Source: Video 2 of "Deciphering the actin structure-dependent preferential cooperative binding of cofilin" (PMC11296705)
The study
The authors use high-speed atomic force microscopy (HS-AFM) and comparison of published actin structures to study filament helical structure and cofilin binding. An actin filament is two strands wound around each other; the distance between crossover points is the half helical pitch.

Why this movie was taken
It shows bare filaments, without cofilin. Purified rabbit skeletal actin filaments are gently held on a lipid membrane (DPPC/DPTAP, 90/10 wt%) in buffer; the related figure used 0.5 mM ATP. There is no fluorescent marker: colour shows surface height, brighter being higher. Left panel, labelled "Bare actin filaments": the AFM image. Right panel, labelled "Filtered": the same field after filtering (the paper uses a Laplacian of Gaussian filter) to make single actin subunits (protomers) easier to see. Imaged at 2 frames per second, played at 5; the printed clock reads 0.0 s in the first frame and 15.5 s in the last. The file may join several clips, so the clock may restart. Scale bars 25 nm.

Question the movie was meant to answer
What do the helical repeat and the spacing of protomers look like along bare actin filaments, and how do they behave over time?

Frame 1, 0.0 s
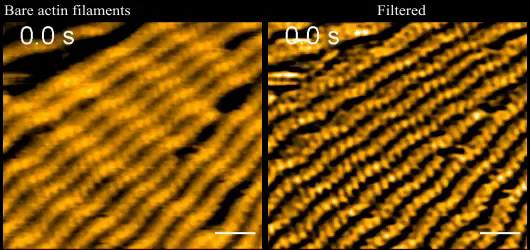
Each filament here is a polymer of actin protomers, arranged as two strands wound around each other. From other structural work, the strands cross about every 36 nm, and neighbouring protomers along one strand lie about 5.5 nm apart. Protomers hydrolyse their bound ATP after assembly, so these filaments probably contain mostly ADP-actin, even with ATP in the buffer. The twist is not perfectly rigid, because contacts between protomers allow small rotations. Cofilin binds between protomers and is known to overtwist the filament, shortening the half helical pitch. This bare lattice is therefore the baseline: the movie asks how regular the crossovers and protomer spacing are, and whether they fluctuate over seconds.

At the start the filaments are intact and packed side by side, nearly parallel and gently curved, probably held by attraction between acidic actin and the positively charged DPTAP lipid. Low gaps between them expose the membrane, and one wide gap separates a filament from the main raft. Height rises and falls along each filament, as expected where one strand passes over the other, and the filtered view resolves rows of bead-like protomers a few nanometres apart. A streaky patch beside the wide gap may be a loosely held segment moving during the scan. One frame cannot yet separate true pitch variation from scanning noise.

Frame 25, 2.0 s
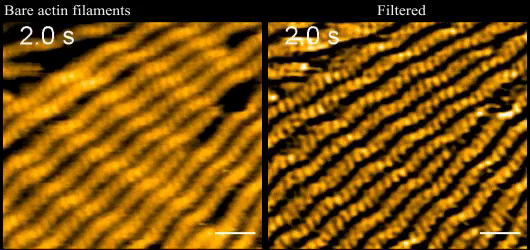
The filaments keep their two-stranded helix over these 2 s, so the packed raft is stable but not frozen. No filament visibly breaks, and the protomers remain in regular rows. Height crests, which mark strand crossovers (PMC4337605), recur about every 35 nm. Crests on each filament sit a few nanometres along from those of its neighbour, always in the same direction, so they form oblique bands. In magnesium paracrystals the half pitch varies less than in loose filaments (PMC4337605), so packing in register probably restrains twisting and sliding here too. The field shifts by 2 to 3 nm as a whole, as stage drift would do.

The clearest changes are at the gaps. Between the second and third filaments in from the wide gap a slit is already open; it reaches further inward at 1.5 s and narrows by 2.0 s. Two filament ends border the central gap, one at its inner end and one at its neck. At 1.0 s the inner end's protomer row reaches about 6 nm further and lower material fills in beyond it, so the gap shortens. That could be a couple of added protomers or a floppy end settling. At the neck, contact opens at 1.0 s and is back by 2.0 s. The loose patch beside the wide gap changes shape from scan to scan, supporting a poorly held segment.

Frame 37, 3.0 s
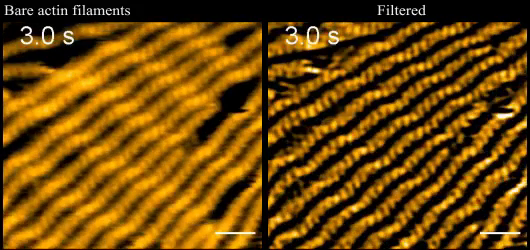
The raft loosens locally while the helices inside it hold their phase. Height crests on the two filaments bordering the wide gap stay at almost the same places through 3.0 s, and protomer rows remain continuous across most of the field. So these filaments show no obvious rotation or sliding.

Packing changes mainly at gaps. The bridge at the central gap's neck thins by 2.5 s and is gone at 3.0 s, joining the two parts, and the gap near the lower edge of the raft widens. The filament ending at the neck keeps its length to within a nanometre or two, so its side contact probably opens because filaments flex sideways. The lipid need not flow for this: DPPC is a gel at room temperature (PMC3588056), and its sparse charge holds filaments only loosely. Speed alone does not rule out subunit exchange, because ADP-actin can leave a barbed end at about 6 per second (PMC3181223), though a pointed end loses only about 0.14 per second (PMC6876572). The inner end keeps the longer row it gained at 1.0 s.

The loose segment beside the wide gap looks blunt-ended at 2.5 s, then touches the raft at 3.0 s through a streaked tip. That fits a weakly tethered end exploring its surroundings, possibly nudged by the AFM tip.

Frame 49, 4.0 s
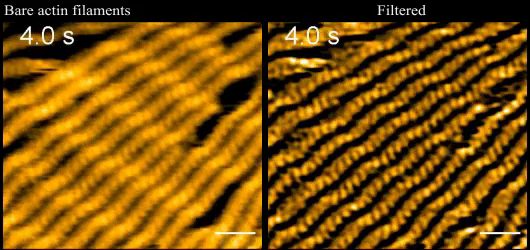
The filaments bend and re-pack reversibly, with no lasting break. At the neck of the central gap, a thin contact re-forms at 3.5 s and is nearly gone at 4.0 s, while the filament ending there keeps its length. Such quick making and breaking therefore fits a flexing filament or swinging end better than protomer gain or loss. The slit between the second and third filaments from the wide gap also partly zips up, and by 4.0 s it is at its tightest so far, except at its outer end.

The gap near the raft's lower edge narrows at one end and lengthens at the other, so the opening shifts along the filaments. Probably the two neighbours zip together behind it and peel apart ahead, exchanging lateral contacts while each stays whole. A small defect inside the raft at 3.5 s has closed by 4.0 s; its scan-line streaks suggest a segment briefly displaced, perhaps by the AFM tip, rather than severed.

Away from these spots, height crests stay close to their earlier places and protomer rows remain continuous. The helix therefore tolerates this bending without an obvious change in twist.

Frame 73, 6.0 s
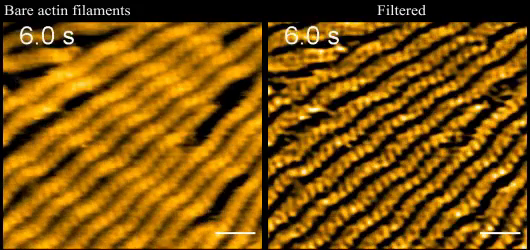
Lateral contacts are giving way again beside the wide gap, while the filaments stay whole. The slit between the second and third filaments, open along much of its length in the first 2 s and mostly zipped by 4.0 s, lengthens at 4.5 s, partly closes by 5.5 s and stands clearly open at 6.0 s, with one short contact left between two openings. That contact lies beside height crests, a few nanometres from the nearest crossovers. The filaments may touch there, although taller parts also look wider to the AFM tip. Opening and reclosing within about a second fits weak electrostatic and lipid-mediated attraction, and the scanning tip may help pry neighbours apart.

The loose segment tapers against the raft at 4.5 s, then looks broader and blunt-ended by 5.5 to 6.0 s, with bead-like protomers now resolved. It is probably lying more firmly on the lipid; rapid growth is not needed to explain this. The central gap's neck is bridged at 5.0 s and open again from 5.5 s, while the protomer row at its inner end stays extended. Protomer rows and height crests persist elsewhere, so re-packing brings no obvious change in twist.

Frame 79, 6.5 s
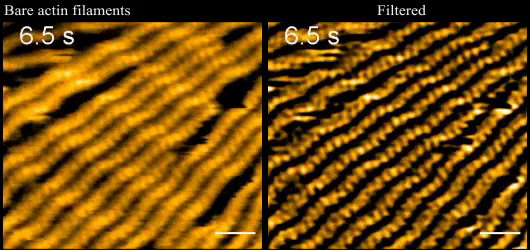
Two changes happen within this scan: the slit beside the wide gap keeps unzipping, and the filament end at the central gap's inner end becomes shorter. Along the slit, the oval opening widens into a long cleft, with the two filaments now about 19 nm apart centre to centre, against 11 to 13 nm for most neighbours in the raft. Their last contact is streaked and displaced, so it is probably breaking and re-forming as the filaments flex. Both filaments stay continuous.

At the central gap's inner end, the protomer row that had reached further since 1.0 s draws back by about 6 nm, close to one rung of the lattice or two protomers, and the low material beyond it disappears. The crests along that filament keep their places, so the filament has not slid back. Two protomers may have left, or a floppy terminal segment may have lifted or been swept away; streaks at the spot suggest that it was moving.

The loose segment looks thinner and streaked near its end, so it was not firmly settled. The neck is bridged again, with an abrupt step between scan lines that suggests sideways motion during the scan. Valleys look deeper almost everywhere, which sharper tip tracking could explain.

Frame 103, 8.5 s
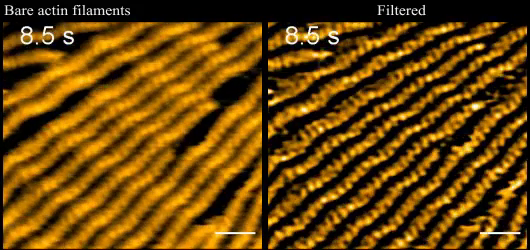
The two neighbours beside the wide gap now lose their last short contact, so their separate openings become one continuous slit by 7.0 s. The unzipping is not one-way: the slit's inner end closes up at 7.0 to 7.5 s, reopens at 8.0 s, and by 8.5 s the slit is pinched into a chain of wider pockets. The pockets lie about 30 to 33 nm apart, close to one half helical pitch, and the pinches between them sit beside the height crests. So the helix does shape the opening, with neighbours seeming closest near crossovers. Part of this may be the AFM tip, which makes taller places look wider.

Both filaments remain continuous through this bending, and their protomers still form regular zigzag rows, so weak lateral bonds yield before the lattice does. The central gap's neck is bridged through 7.5 s, then thins again, while the filament ending there keeps its length. The inner end stays at its new, shorter position, so the retreat seen at 6.5 s was not a flicker. The loose segment keeps a fairly constant length, giving no sign of growth or shortening. Crests show no obvious drift along the filaments.

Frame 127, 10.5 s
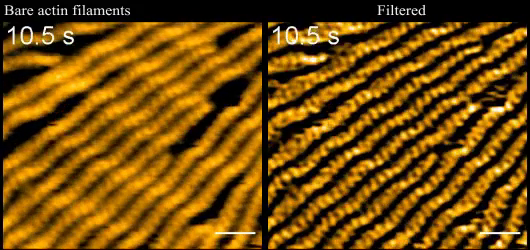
The two neighbours beside the wide gap stay fully unzipped through 9.5 s, then begin to re-zip. Their slit narrows at 10.0 s, from about 19 to 17.5 nm between filament centres, and by 10.5 s its inner stretch has mostly closed while a streaked contact splits the outer part into pockets. Both filaments remain continuous, and their half helical pitch beside the slit is the same whether it is open or narrow, so lateral contacts re-form without a change in twist.

The loose segment bends its end against the raft at 9.5 s, then looks straighter and blunt again by 10.0 s, as a tethered end sampling a contact would. Crests on the two nearby filaments stand about a fifth higher than in the rest of the raft, as they have since early in the movie, perhaps because filaments are crowded or lifted there.

The protomer row at the central gap's inner end holds its shorter length, within about 1 nm, and the recess beyond it looks deeper at 9.0 s. The low material that lay there earlier has not come back. At the neck the two parts of the gap stay joined, but the filament ending there has not shortened.

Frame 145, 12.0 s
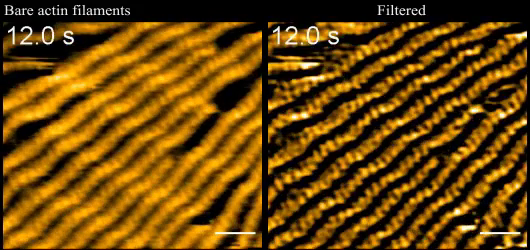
The filaments pass free space from one pair to another. By 11.0 s the slit beside the wide gap shrinks to separate pockets, its filaments drawing in to about 16.5 nm, while two valleys further in another pair spreads from about 12 to 14 nm. That new opening deepens at 11.5 s and is still open at 12.0 s. The valley between them keeps nearly the same spacing, so the two filaments there probably moved together, closing one space and opening the other. Over the movie so far the two openings tend to change in opposite ways, which supports a real exchange. The filaments beside them look wavy but stay continuous, with protomer rows intact, so bending again shows no obvious change in twist.

The protomer row at the central gap's inner end stays in its shorter position. Some faint, low signal returns beyond it at 11.0 to 12.0 s, but no bead is added. The gap's neck is bridged at 11.0 s, open at 11.5 s and bridged again at 12.0 s.

All crests shift together by 2 to 3 nm along the filaments around 11 s and then come back, which fits stage drift better than sliding of single filaments.

The loose segment touches the raft at 11.5 s, then breaks into scan-line streaks at 12.0 s, as expected if it moves during the scan rather than depolymerising.

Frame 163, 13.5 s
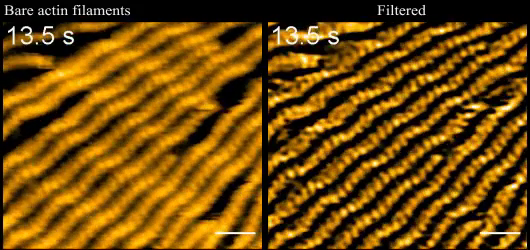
Two neighbouring filaments just inside the raft, near the wide gap, unzip again, so the re-closing seen before 12.0 s was only temporary. Their openings are separated by a contact at 12.0 s that shrinks to a thin thread at 12.5 s. By 13.0 s the contact has gone, leaving one continuous slit that is still wide open at 13.5 s. A contact that thins before it parts fits a few weak lateral bonds giving way as the filaments flex, probably with some help from the scanning tip. Both filaments stay continuous and keep their crests close to the same places, so separation again causes no obvious change in twist.

The loose segment pulls back from the raft at 12.5 s, tapers against it at 13.0 s and looks broader and blunt at 13.5 s, which fits a tethered end moving rather than steady growth or loss. The bridge at the central gap's neck is reduced to scan-line streaks from 13.0 s, as expected of a mobile end. Elsewhere zigzag protomer rows remain regular.

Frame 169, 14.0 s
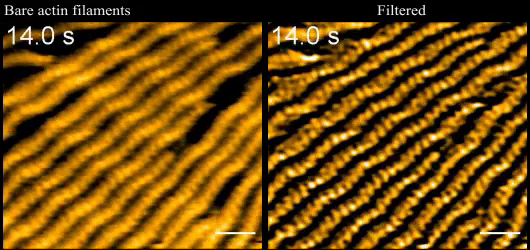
The filament end at the central gap's neck becomes shorter, and the two parts of the gap join into one continuous opening. At 13.5 s this end was still full length but broken into scan-line streaks; at 14.0 s the streaks are mostly gone and the row stops about 4 to 5 nm earlier, relative to crests on the same filament. That distance is one or two protomers. An end that was visibly unsteady just beforehand may have lost its terminal subunits, on its own or with help from the scanning tip; a terminal piece bent out of the tip's path could look the same. The protomer row at the gap's inner end does not change length, so the two ends behave independently.

The two neighbours that had unzipped near the wide gap keep nearly the same distance apart, and their slit stays open, reaching further inward. The loose segment goes from broad and blunt to a thinner tip reaching the raft, another brief contact by a tethered end.

Both neighbours remain continuous, with crests near their earlier places. Protomers look crisper across much of the raft, but steadier tip tracking could explain that.

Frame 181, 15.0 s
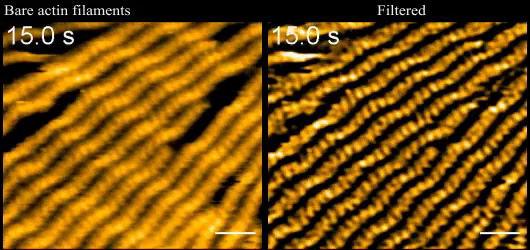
The raft keeps changing its lateral contacts while the neck end stays short. The slit between the two neighbours near the wide gap zips up along its inner stretch at 14.5 s, then opens at 15.0 s wider than before, from about 16.6 to 18.7 nm between filament centres. Its inner end now stops abruptly at a scan line, so the filaments probably moved partway through that scan. Near the raft's lower edge the gap is still long at 14.5 s, then shrinks to a small, streaked remnant at 15.0 s, probably because the filaments beside it flexed together.

At the central gap's neck, the shortened end remains in its new position at 14.5 and 15.0 s. It is sharply outlined at 15.0 s with the gap wide open beside it, so the missing length is not simply a streak from one bad scan. The blunt protomer row at the gap's inner end keeps its length, so nothing was gained or lost there.

The loose segment thins into streaks again. Protomer rows stay zigzag and crests show no obvious drift, though shallower valleys make neighbours harder to separate.

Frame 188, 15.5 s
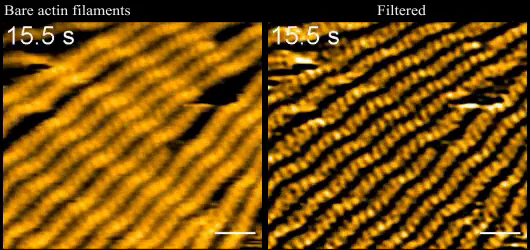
The two neighbours near the wide gap swing back toward each other, so the slit that had opened at 15.0 s narrows again within one scan. Its inner end now tapers into the valley instead of stopping abruptly, which supports my guess that the filaments moved partway through the previous scan. The gap near the raft's lower edge stays small.

A scan-line streak crosses the central gap's neck, so the shortened end there is again moving during the scan; the row behind it still falls short of its length before 14.0 s. The blunt protomer row at the inner end stays in place.

Along the filaments, crests repeat about every 35 nm and protomer rungs about every 5.7 nm, roughly six rungs per half helix, as expected for about 13 protomers. Over 15.5 s, each measured half helix varies by only about 1 to 2 nm from scan to scan with little or no lasting trend, and the variation looks mostly like measurement noise. The raft's lateral contacts thus change repeatedly while the bare helix keeps its phase and pitch.

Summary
Bare actin filaments are two-stranded helices of protomers, and here weak attractions to each other and to the charged, gel-phase lipid probably hold them in a near-parallel raft. Height crests mark the helical repeat and keep a fixed offset of a few nanometres between neighbours, forming oblique bands. A slit between the second and third filaments from the wide gap is open from the start, mostly zips by 4 s, reopens from 4.5 s into one long slit by 7 s, is pinched into pockets by 8.5 s, and narrows from 10 s as space passes to a valley further in (11 to 12 s). Opening and closing recur until 15.5 s. Two filament ends border the central gap. The inner end reaches about 6 nm further from 1.0 to 6.0 s, then draws back at 6.5 s and stays short. The neck end keeps its length until 13.5 s, then is 4 to 5 nm shorter from 14.0 s and remains short at 15.5 s. A loose segment stays mobile throughout. Other filaments remain continuous. Lateral contacts therefore yield within a scan or two, while the helix shows no obvious change. The scanning tip may contribute to the motion.

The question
The movie answers much of it. Crests repeat every 35 nm on average (spread about 2 nm), and protomer rungs every 5.7 nm, both by the scale bar. About six rungs fit each half helix, as expected for roughly 13 protomers. Earlier AFM of bare filaments gave 36.8 ± 4.3 nm, and 36.5 ± 3.0 nm in paracrystals (PMC4337605). Sites differ, from about 30 to 37 nm, but each keeps its value: scan-to-scan variation is 1 to 2 nm with little or no lasting trend. Almost no half helix looks shorter than 29 nm, so there is no sign of the 25% shortening that cofilin causes (PMC4337605), and pitch beside the slit is the same whether it is open or narrow. The movie does not settle how much real pitch fluctuation there is: at 2 frames per second the variation looks mostly like measurement noise, and rapid or one-protomer changes could be hidden.

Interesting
1. Contacts may follow the helix. At 8.5 s the slit's pockets lie about one half pitch apart, with pinches beside the height crests, so neighbours seem closest near crossovers. Confidence is moderate for the spacing, low for the contact site, because taller parts look wider to the tip. Test: map contacts with sharper tips and compare isolated filaments with rafts at different DPTAP or salt levels.

2. Free space passes between valleys. As the slit narrows, a valley two places further in tends to widen, most clearly at 11 to 12 s. Exchange is fairly clear; its cause is not. Test: correlate filament displacements while varying tip force, scan direction and lipid phase.

3. Filament ends change by one or two protomers. Both changes exceed the scan-to-scan scatter in end position and occur relative to crests on the same filament. Each end shortened about once in 15 s. ADP-actin leaves pointed ends at about 0.14 per second (PMC6876572) and barbed ends at about 6 per second (PMC3181223), so pointed ends, or barbed ends balanced by free monomers, could fit. Subunit loss is plausible with moderate confidence; a bent or swept-away end piece remains possible. Test: longer imaging with capping protein or phalloidin, and lower tip force.

